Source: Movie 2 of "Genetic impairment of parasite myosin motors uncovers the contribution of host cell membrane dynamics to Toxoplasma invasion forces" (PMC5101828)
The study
The authors film Toxoplasma gondii tachyzoites, with or without particular myosin motors, in contact with cultured non-phagocytic mammalian cells carrying fluorescent membrane or actin reporters. They ask what the parasite motor and the host cell each do during invasion. Myosin A was thought to supply the parasite's invasive force, yet parasites lacking it can be kept in culture.

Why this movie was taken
It follows a tachyzoite lacking myosin A (ΔMyoA) with a living human U2OS osteosarcoma cell. The host cell transiently expresses GFP fused to the PDGF receptor transmembrane domain, which marks its plasma membrane. Top panel: differential interference contrast. Bottom panel, labelled PM: the membrane reporter, in greyscale, from a spinning-disk confocal microscope. The printed clock (min:s) runs from 00:00.000 to 15:18.721 over 454 frames, so about 2 s per frame on average. Scale bar 5 µm. No drug treatment is mentioned.

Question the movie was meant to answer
What do the parasite and the host plasma membrane each do, over time, when a tachyzoite without myosin A interacts with the cell?

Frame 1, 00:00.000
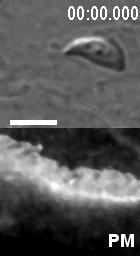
A *Toxoplasma* tachyzoite without myosin A is resting against the thin margin of a U2OS cell, apparently still outside it. In normal invasion, the parasite attaches by its pointed apical end, secretes rhoptry neck proteins that assemble a ring-shaped moving junction with the host surface, and passes through that ring. The host plasma membrane folds around it and becomes the parasitophorous vacuole. Myosin A, anchored beneath the parasite's plasma membrane, is thought to pull on actin linked to surface adhesins and so supply the forward force. Removing it tests whether entry still occurs, and whether another parasite motor or the host membrane does the work.

The unlabelled parasite is an intact crescent about 6.5–7 µm long, one end tapered and probably apical, the other broad. Matching the two panels places it over the host's outer lamella, where the GFP–PDGF receptor transmembrane reporter marks a continuous sheet with a scalloped free edge, suggesting active protrusion or ruffling. The reporter shows no parasite-shaped void or enclosing outline, so no vacuole is evident. A small bright fleck lies near the tapered tip; it could be membrane folding at a contact or an ordinary ruffle, and one frame cannot show whether a junction has formed.

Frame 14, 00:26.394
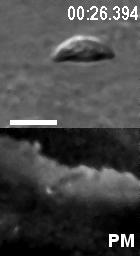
The parasite creeps forward with its tapered end leading and pivots on the host surface, so it retains some motility without myosin A. Its tip advances about 1.2 µm in 26 s while its body swings by about 20°, keeping its crescent shape. Translation plus pivoting resembles the short, slow, mostly circular glides reported for tachyzoites lacking myosin A (PMC3954763). Myosin C, which spreads along the parasite's periphery when myosin A is missing (PMC4231161), could contribute; host-surface movement or passive drift could too. Wild-type tachyzoites typically glide at about a micrometre per second or more.

By the end, a new bright spot of PDGF receptor transmembrane reporter coincides with the tapered tip, faint about 4 s earlier and now distinct. Host membrane is probably folding or piling up at this apical contact, perhaps at a future entry site, although a chance ruffle remains possible. A dark band in the reporter under the parasite could be membrane it is deforming. The parasite shows no constriction and no membrane encloses it, so entry is not evident. The whole sheet's dimming and recovery probably reflects focus or display scaling, not membrane loss.

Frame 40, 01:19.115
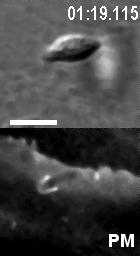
The host plasma membrane is building a cup around the apical end of the parasite, which makes a chance ruffle unlikely. The reporter spot at the tip widens into a crescent within about 20 s, then into a cup opening toward the parasite's body. By 01:19 its arms reach roughly 1.5 µm back along the flanks, while the dark band continuous with the cup's interior probably marks where the body displaces or indents host membrane.

Over these 53 s the tip advances only about 1 µm while the rear swings and the crescent becomes more spindle-shaped, suggesting a slight roll. Wild-type tachyzoites usually enter completely within about half a minute. The cup could be an invagination pushed in by residual parasite motility, host membrane protruding around the tip, or both. The parasite shows no clear constriction, so a moving junction remains unproven, and most of its body is still unenclosed. A second, fluctuating reporter spot near its rear could be another membrane contact or an ordinary ruffle.

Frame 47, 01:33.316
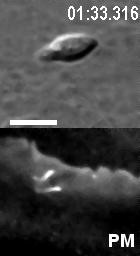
The parasite appears to have begun entering the host cell. Its tapered end advances about 0.7 µm in 14 s, faster than before, while its rear follows by only about 0.3 µm. The front 1.5–2 µm is now narrower and lower in contrast, separated from the thicker body by a shoulder. The brightest parts of the two reporter arms lie beside that shoulder, so the parasite is probably squeezing through a moving junction there, though no junction protein is labelled.

The host membrane pocket deepens in both directions. Its base moves forward with the tip while its arms reach about 0.5 µm farther back, now flanking roughly 2–2.5 µm of the parasite. Forward movement of the tip suggests residual parasite force, perhaps from another motor; the lengthening, bright rims suggest that host membrane also rises around it. Most of the body remains outside. The rear reporter spot fades, favouring an ordinary ruffle. The intervening brightening and blurring of the sheet is probably a focus excursion, which hides the exact order of events.

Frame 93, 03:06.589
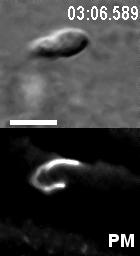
The host plasma membrane is now extending along a parasite that has nearly stopped, evidence for an active host contribution. The parasite creeps forward about 1 µm until roughly 02:36, then holds its position. In the next 30 s the reporter-bright arms lengthen rearward, by nearly 2 µm on the flank facing the lamella's free edge and about 1 µm on the other. That second arm had first shortened and curled into a bright knob, so the two sides advance independently. The arms now flank roughly 80% and 60% of the body, but the rear stays open.

Host actin probably drives this protrusion; it is unlabelled here, but in another movie from the same study F-actin lines the same kind of arms. Both arms extend past the parasite's shoulder, now farther back and softer, so their bright ends may be folds overlapping the junction. A faint inner line, seen from about 02:28 with a darker pocket ahead of it, lies about 2 µm behind the tip. It could be the junction edge of a vacuole starting to form, or a second membrane layer. The sheet's dimming probably reflects focus or display scaling, so arm brightness does not measure reporter recruitment.

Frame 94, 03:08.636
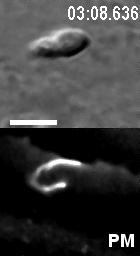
The parasite and the membrane cup around it are essentially unchanged over these 2 s, so the stall continues. The parasite's tip and rear stay in place, its front half remains narrower than the rear, and both reporter-bright arms keep their shape. The arm facing the lamella's free edge may reach about 0.2 µm farther back, which fits continued slow host protrusion but is too small to separate from frame-to-frame variation. The rear is still open.

The surrounding host sheet returns to view with the same scalloped edge, supporting the earlier reading that its dimming was a focus or display effect rather than membrane loss. The cup's interior stays darker than the sheet behind it, probably because the parasite's front half fills that space and excludes host membrane. A cup that holds its form while the parasite is still is probably a stable fold, perhaps supported by host actin or by adhesion to the parasite, rather than a passing ruffle.

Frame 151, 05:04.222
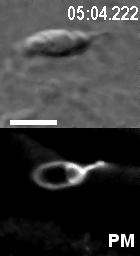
The host plasma membrane closes behind the parasite, apparently before the parasite has finished entering. Between 03:08 and 03:39 the shorter arm extends by about 2 µm, twice as far as its partner, and catches up. By 03:45 the two meet at the rear in a complete loop, at least in this optical plane, while the tip stays put and the rear end slips back slightly. Host protrusion, probably actin-driven, therefore does most of the enclosing. The membrane then narrows behind the parasite into a tail about 2 µm long, also visible in DIC.

Inside the loop, a boundary between a darker front and a greyer rear shifts about 2 µm rearward between 03:08 and 05:04, as the parasite's shoulder does in DIC. This is probably a moving junction: the dark front would lie in the forming vacuole, and the bright, thick rear rim would be host folds over a part not yet internalised. In another movie from the study, F-actin lines that rear part but not the new vacuole. Because the boundary slides back while the parasite hardly advances, it resembles a capped junction, which in other work travels rearward with host membrane when entry is interrupted (PMC4316648). Parasite traction or host membrane movement could drive it; closure does not show that the vacuole has sealed or detached.

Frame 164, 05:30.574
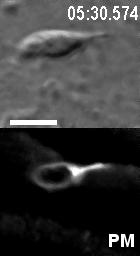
The parasite's last exposed part appears to pass into the vacuole, completing internalisation without myosin A. The greyer rear pocket, probably the part still behind the junction, shrinks from about 1.5 µm long to a small remnant by 05:22, then disappears by 05:26 into a solid, reporter-bright knot of host membrane. The shoulder seen in DIC smooths away over the same period, supporting the interpretation of a moving junction passing off the parasite's posterior end.

The pocket closes from both sides. The vacuole's rear boundary moves about 0.5 µm farther back, while the parasite itself goes forward, tip and rear each by about 0.6 µm in DIC. The last passage therefore combines forward movement of the body with rearward travel of the junction. Residual parasite force fits this, and so does host membrane squeezing the rear inward; a tilt out of the optical plane could exaggerate the pocket's loss.

The knot remains continuous with the roughly 2 µm membrane tail, so the vacuole has probably not detached. Whether its neck has sealed cannot be resolved here.

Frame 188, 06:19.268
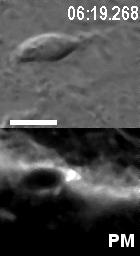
The host plasma membrane is dismantling the folds left by closure, while the enclosed parasite's front stays in place. The taut, bright tail behind the vacuole broadens and shortens from about 05:46. A small spike grows from it by 06:03, suggesting that local ruffling persists, and by 06:09 the reporter is concentrated mainly in a compact knot against the vacuole's rear. The tail's ridge also shortens in DIC. Relaxation or retraction of the protrusion, with its membrane returning to the lamella, would explain this. Actin disassembly is likely: actin is unlabelled here, but in another movie from the same study the F-actin around the parasite shrinks to a tail behind it and fades.

The parasite's tip barely moves and it keeps its spindle shape, while its tapered rear end draws forward by about 0.7 µm, partly because overlying folds collapse. No constriction returns, which supports completed internalisation. A clear void in the host sheet still marks its vacuole. The knot still touches that void, so neck sealing or detachment remains unproven.

The abrupt return of the sheet at 06:09 and the larger void probably reflect a focus and display change, so they do not show vacuole growth or reporter loss from its membrane.

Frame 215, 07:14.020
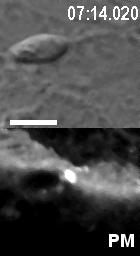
The host plasma membrane condenses its leftover folds behind the vacuole, while the enclosed parasite moves a little deeper. The knot holds its spiky outline until about 06:37, then loses its projections and by 06:55 is a smooth, reporter-bright oval about 1.3 µm long, which keeps its shape and place to 07:14. This is probably the excess membrane of the closure site collapsing into a tight plug, perhaps at the vacuole's neck.

Over the same period the parasite's front advances by roughly 0.7–1 µm and its rear moves forward about as much, becoming blunt instead of tapering into the thick ridge, of which only a thin trace remains. The taper probably included host folds now collapsed, so rear displacement overstates true travel. Because the knot does not follow, the parasite may be pulling away from its entry site, which fits sealing. The void in the reporter barely shifts, however, and still abuts the knot, so detachment is not shown. Residual motility or host cytoskeletal forces could drive this movement.

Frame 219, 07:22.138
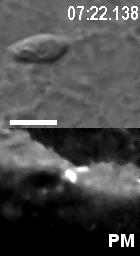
The parasite stays enclosed and essentially still over these 8 s, while the host plasma membrane keeps a small fold beside the closure site. Faint beads of reporter in the notch of the lamella's free edge resolve by 07:18 and become a smooth, bright rod about 1.4 µm long, pointing away from the knot. Focus shifts explain much of this, but at a similar focus the rod is thicker at 07:22 than at 07:18, so slight local ruffling is possible.

The shifts also reveal depth. At 07:16 the vacuole's void and knot are clear while the lamella edge blurs; at 07:20 the edge and rod are crisp while the knot fades. The knot therefore probably lies nearer the vacuole's level than the rod's, consistent with a plug at its neck. It still abuts the void, so detachment remains unproven. The void's changing size and rim follow focus, not vacuole swelling.

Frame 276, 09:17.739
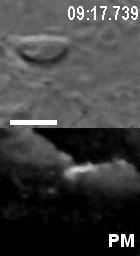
The enclosed parasite changes its orientation or shape inside the host, while the host membrane folds behind it stay in place. The parasite's spindle becomes a D shape with one straight and one curved side, and its tapered front appears roughly 0.5–1 µm shorter while its rear hardly moves. A crescent-shaped cell rolling or tilting inside its vacuole would explain this better than renewed forward travel, although focus may exaggerate it. In other work, tachyzoites rotate during entry and turn again near its end (PMC4316648); whether this late change is related is a guess.

The knot is a distinct oval until about 07:42, joins the neighbouring rod in a bent fold by 08:00, then flattens and fades relative to it. By 09:17 they form one blurred band about 3 µm long along the lamella's notch. The knot lies nearer the vacuole's level than the rod does, so a slow focus drift toward the rod could produce this fading, and membrane loss is not shown. The merging suggests that knot and rod are parts of one connected fold. The sheet's slow dimming is probably bleaching or defocus. As the void fades with the sheet, detachment remains unresolved.

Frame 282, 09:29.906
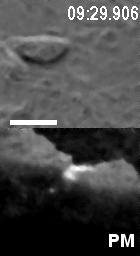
The enclosed parasite rests inside the host cell over these 12 s, and the host plasma membrane still holds a fold at the closure site. The parasite keeps its D shape and position, with no renewed constriction or forward travel, so the change in orientation or shape seen earlier has settled, at least for now.

Between 09:27 and 09:29 the whole reporter sheet brightens and sharpens, probably a focus or display change, and the band in the lamella's notch resolves into a thin rod with a bright lobe at its vacuole-facing end. That lobe lies where the knot was, so folded membrane persists there, joined to the rod, and its fading by 09:17 was at least partly defocus. The lobe still adjoins the dark region around the parasite's rear, which leaves neck sealing and detachment unresolved. A small reporter spot beside the parasite's curved flank stays in place and could be a vesicle or a minor fold.

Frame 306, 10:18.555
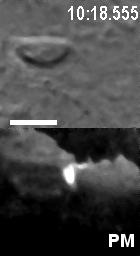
The host plasma membrane fold behind the enclosed parasite looks larger, so its leftover membrane persists and may still be remodelled. Between 09:29 and 10:10 the lobe of PDGF receptor transmembrane reporter grows from about 1 µm to a wedge just over 2 µm long, spanning much of the vacuole's rear, then rounds slightly by 10:18. The adjoining rod shortens from about 2 to 1.3 µm, so membrane may be shifting from rod to lobe. However, the parasite's void gains a faint outline over the same period, a sign that the optical plane is moving toward the vacuole and the lobe beside it. This shift and display saturation could account for much of the growth, although the lamella's edge stays crisp. Small spikes stand along that edge from about 10:02.

The parasite keeps its D shape, moving no more than about 0.3 µm, so the larger fold does not visibly push it deeper. Its outline still abuts the lobe, leaving detachment unresolved. The small flank spot fades.

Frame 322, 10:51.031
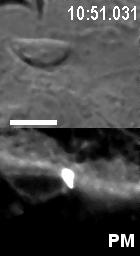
The host plasma membrane keeps its compact fold behind the enclosed parasite, and neither partner moves appreciably. Until 10:44 the lobe stays in place, its apparent size varying with brightness, and the spikes along the lamella's edge barely change, so they are probably stable points rather than active protrusions.

By 10:51 a focus shift, probably upward, blurs the margin and rod but reveals a reporter rim around a dark D-shaped space about 5.5 µm long, matching the parasite. The lobe, still about 2 µm long, remains sharp at its rear, supporting a fold that reaches the vacuole's level. The bright band along the parasite's straight side is probably host surface membrane, cut where the lamella thickens.

The rim is probably vacuole membrane retaining reporter. In other work the moving junction filters many host transmembrane proteins out of the vacuole (PMC3053350), but in another movie from this study the same reporter outlines the vacuole of a ΔMyoA parasite for hours, so this one evidently passes. The rim still meets the lobe, so detachment remains unproven.

From about 10:28 a second crescent-shaped cell, probably another tachyzoite, slides into view beside the enclosed one, its pointed end leading.

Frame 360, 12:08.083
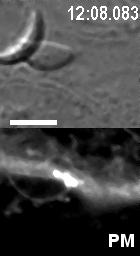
A second crescent-shaped cell, probably another tachyzoite, glides over the host surface and settles above the front of the enclosed parasite. Between 11:03 and 11:29 it slides lengthwise along its own curve, its leading end covering about 3 µm in 14 s, then nearly stops by 11:41. That path resembles slow circular gliding, although drift is possible. Its strong DIC contrast suggests that it is still outside, and the reporter shows no new cup beneath it, so contact alone does not provoke visible wrapping in this plane.

The first parasite stays enclosed but its straight side tilts by roughly 10°, perhaps because the newcomer presses on it. The host fold behind it swings from across the vacuole's rear to an oblique, beaded rod nearly 3 µm long. By 12:08 the reporter rim is a thin line that largely separates the void's rear corner from the fold, with short tags on its curved side. A focus change probably sharpens it; the fold still touches the vacuole's rear, so detachment remains unproven.

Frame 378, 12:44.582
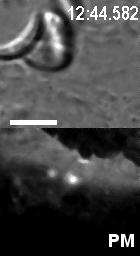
The host plasma membrane fold behind the enclosed parasite draws out into two reporter spots, so its stored membrane is still being remodelled. The beaded rod thins at its waist by 12:14, and a gap shows by 12:20, while both parts are still saturated; a thread too faint to see could still join them. The smaller bead stays put until 12:34, then at 12:36 jumps about 0.9 µm toward the parasite's front, and slips partly back by 12:40. Such a jump and return suggests a bead on an unseen elastic tether more than a free vesicle. The larger lobe shrinks to about 1 µm, though lower brightness and defocus exaggerate this. Focus has also left the vacuole's rim for the lamella, so neck sealing cannot be judged.

Another crescent-shaped cell, probably a third tachyzoite, comes down into focus by 12:26, lies along the enclosed parasite's straight side by 12:38, then swings across its rear by 12:44. It could be motile or carried by fluid. The enclosed parasite holds its place, and no new cup forms around the visitor.

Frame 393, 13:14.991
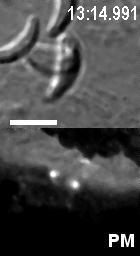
The third crescent-shaped cell, probably another tachyzoite, slides lengthwise across the rear of the enclosed parasite and stops, without provoking a new cup. Its leading end advances about 4 µm along its own curve by 12:54, slips back about 1 µm by 12:58, then pivots only slightly. Motion along its curve favours short-lived gliding, although fluid could have carried it. The enclosed parasite's outline shows through it undisturbed, so the two cells probably lie at different depths, with the first inside the host. A further crescent-shaped cell descends beside the newcomer's upper end by 13:10, again without visible host wrapping.

The host membrane's two leftover spots persist as compact beads. The larger one rounds up and drifts about 0.6 µm, while the smaller now holds nearly steady. They could be vesicles or still-connected folds. The vacuole's thin reporter rim reappears at 12:50–12:54, still touching the larger bead, so detachment remains unproven; its later fading probably follows focus.

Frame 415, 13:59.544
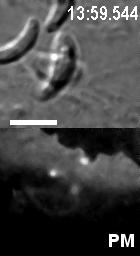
The vacuole is shifting sideways inside the host cell, while the leftover host membrane behind it behaves as if it were tethered. From about 13:29 the enclosed parasite's straight side moves gradually by nearly 1 µm away from the lamella's free edge. The vacuole's thin reporter rim, when visible, moves the same way, and the larger bead follows by about 0.5 µm at the rim's rear corner, so it is probably attached to the vacuole. Host cytoskeletal forces, pressure from the overlying cell or a roll could cause the shift.

The smaller bead darts about 2 µm along the vacuole toward the parasite's front between 13:27 and 13:31, leaves a faint reporter spot near its starting place, and has sprung most of the way back by 13:33. By 13:45 a second faint spot lies beside it on the side toward the larger bead. Stretch and recoil fit a membrane thread joining the two beads, although neither the whole thread nor a link to the surface is visible.

The overlying tachyzoite slides about 0.5 µm the other way, and a small bulge beside it is probably the enclosed parasite's rear emerging from beneath. No visitor gains a host cup. The membrane fold in the lamella's notch rounds into a bright bead by 13:51, whereas the larger bead's late dimming may be defocus.

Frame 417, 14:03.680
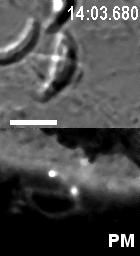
The vacuole keeps its shape and position over these 4 s, with its reporter-positive boundary and attached bead intact. The reporter weakens everywhere at 14:01, then by 14:03 resolves a thin, nearly continuous rim around a dark D-shaped space about 5 µm long. The larger bead is sharp again at the rim's rear corner, so its earlier dimming was defocus rather than membrane loss. As it sharpens, the bead in the lamella's notch fades although the surrounding sheet brightens, again placing the larger bead nearer the vacuole's level.

The closed, parasite-shaped rim fits a vacuole membrane derived from the host surface and still holding some reporter; merely draped host membrane is less likely. The bead touches it without a visible gap, so neck sealing and detachment stay unproven. The slow sideways drift would be too small to detect in 4 s.

The tachyzoite lying across the enclosed parasite keeps its place, and no second outline follows its body, which supports its being outside, above the host. Its narrower profile probably reflects focus.

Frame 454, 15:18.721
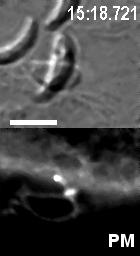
The host plasma membrane fold behind the vacuole now shows as one connected structure: a reporter thread joins its two beads, as the smaller bead's recoil had suggested. By 14:07 an intermediate spot lies between them, by 14:15 it has merged with the smaller bead, and from 14:23 a thin strand spans most of the gap. The beads move from about 3 to 2 µm apart by 14:40, then hold; by 15:18 the strand has faded. Shortening of a membrane tether would explain this, although a focus change probably helped reveal it.

The vacuole's rim stays continuous around the parasite and shifts roughly 0.4 µm farther from the lamella's edge. The larger bead flattens against its rear corner without a visible gap, so a membrane link to the surface may persist and detachment remains unproven.

No overlying tachyzoite gains a bright cup. A rounded dark patch in the sheet lies partly beneath one of them, but similar patches lie elsewhere, so it is probably surface relief. The movie ends with this parasite enclosed without myosin A, after minutes of stalling and probably active host wrapping, though residual parasite motility may have helped.

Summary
A *Toxoplasma* tachyzoite lacking myosin A entered a U2OS cell slowly, probably through shared parasite and host work. In other studies, tachyzoites usually enter in about 25 s (PMC4316648), whereas those without myosin A often stall, some for minutes (PMC3954763). Here the parasite crept forward apex-first, and by 01:19 PDGF receptor transmembrane reporter marked a host plasma membrane cup around its tip. The parasite showed a constriction from 01:33 and nearly stalled after 02:36, while the cup's arms lengthened along it. They met behind it by 03:45, before entry was complete. A probable junction moved slowly rearward over the stalled body, the parasite then advanced slightly, and the last exposed part seemed to pass into the vacuole by about 05:26. The host then retracted its membrane tail and kept leftover folds at the vacuole's rear until 15:18. From about 13:29 the vacuole shifted slightly sideways. Other tachyzoites arrived from about 10:28 without gaining visible host cups.

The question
The movie answers partly. It clearly shows that this parasite became enclosed without myosin A, and that host plasma membrane extended around it while it barely moved (02:36 to 03:45). The reporter rims at 12:08 and 15:18 support lasting enclosure; in another movie from the study the same reporter outlines such a vacuole for hours. The early tip advance (00:00 to 01:33) shows some remaining motility. The movie does not show which force moved the junction over the parasite (03:08 to 05:26): another motor, host membrane or both. Host actin and junction proteins are unlabelled here, though a companion movie shows F-actin on the same kind of arms and not on the new vacuole. Neck sealing is unresolved. This movie has no control of its own, but in a companion movie parasites that keep myosin A (lacking B and C) entered HeLa cells in roughly 20–25 s without such long arms.

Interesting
First, the cup's two arms grew unevenly; one shortened and curled before catching up by about 03:39. Host protrusion may be controlled locally on each flank. I am fairly sure of the asymmetry, not its cause. Imaging host actin in three dimensions, with Arp2/3 or formin inhibitors, would test this.

Second, bright reporter folds remained at the vacuole's rear for nearly ten minutes after entry. One bead stretched about 2 µm away and recoiled at 13:31, and a strand later joined it to its partner. The neck may seal or detach slowly. The tether between beads is likely; a membrane link to the surface is uncertain. Photobleaching the vacuole rim, or adding a membrane-impermeant surface dye after entry, would test continuity.

Third, the probable junction travelled about 2 µm rearward between 03:08 and 05:04 although the parasite hardly advanced. This resembles the capped junctions seen elsewhere when entry is interrupted (PMC4316648). Weak traction without myosin A might favour capping over forward movement; my confidence is moderate for the motion and low for the cause. Filming ΔMyoA parasites with a labelled junction protein (RON2) and a host membrane marker would test this.

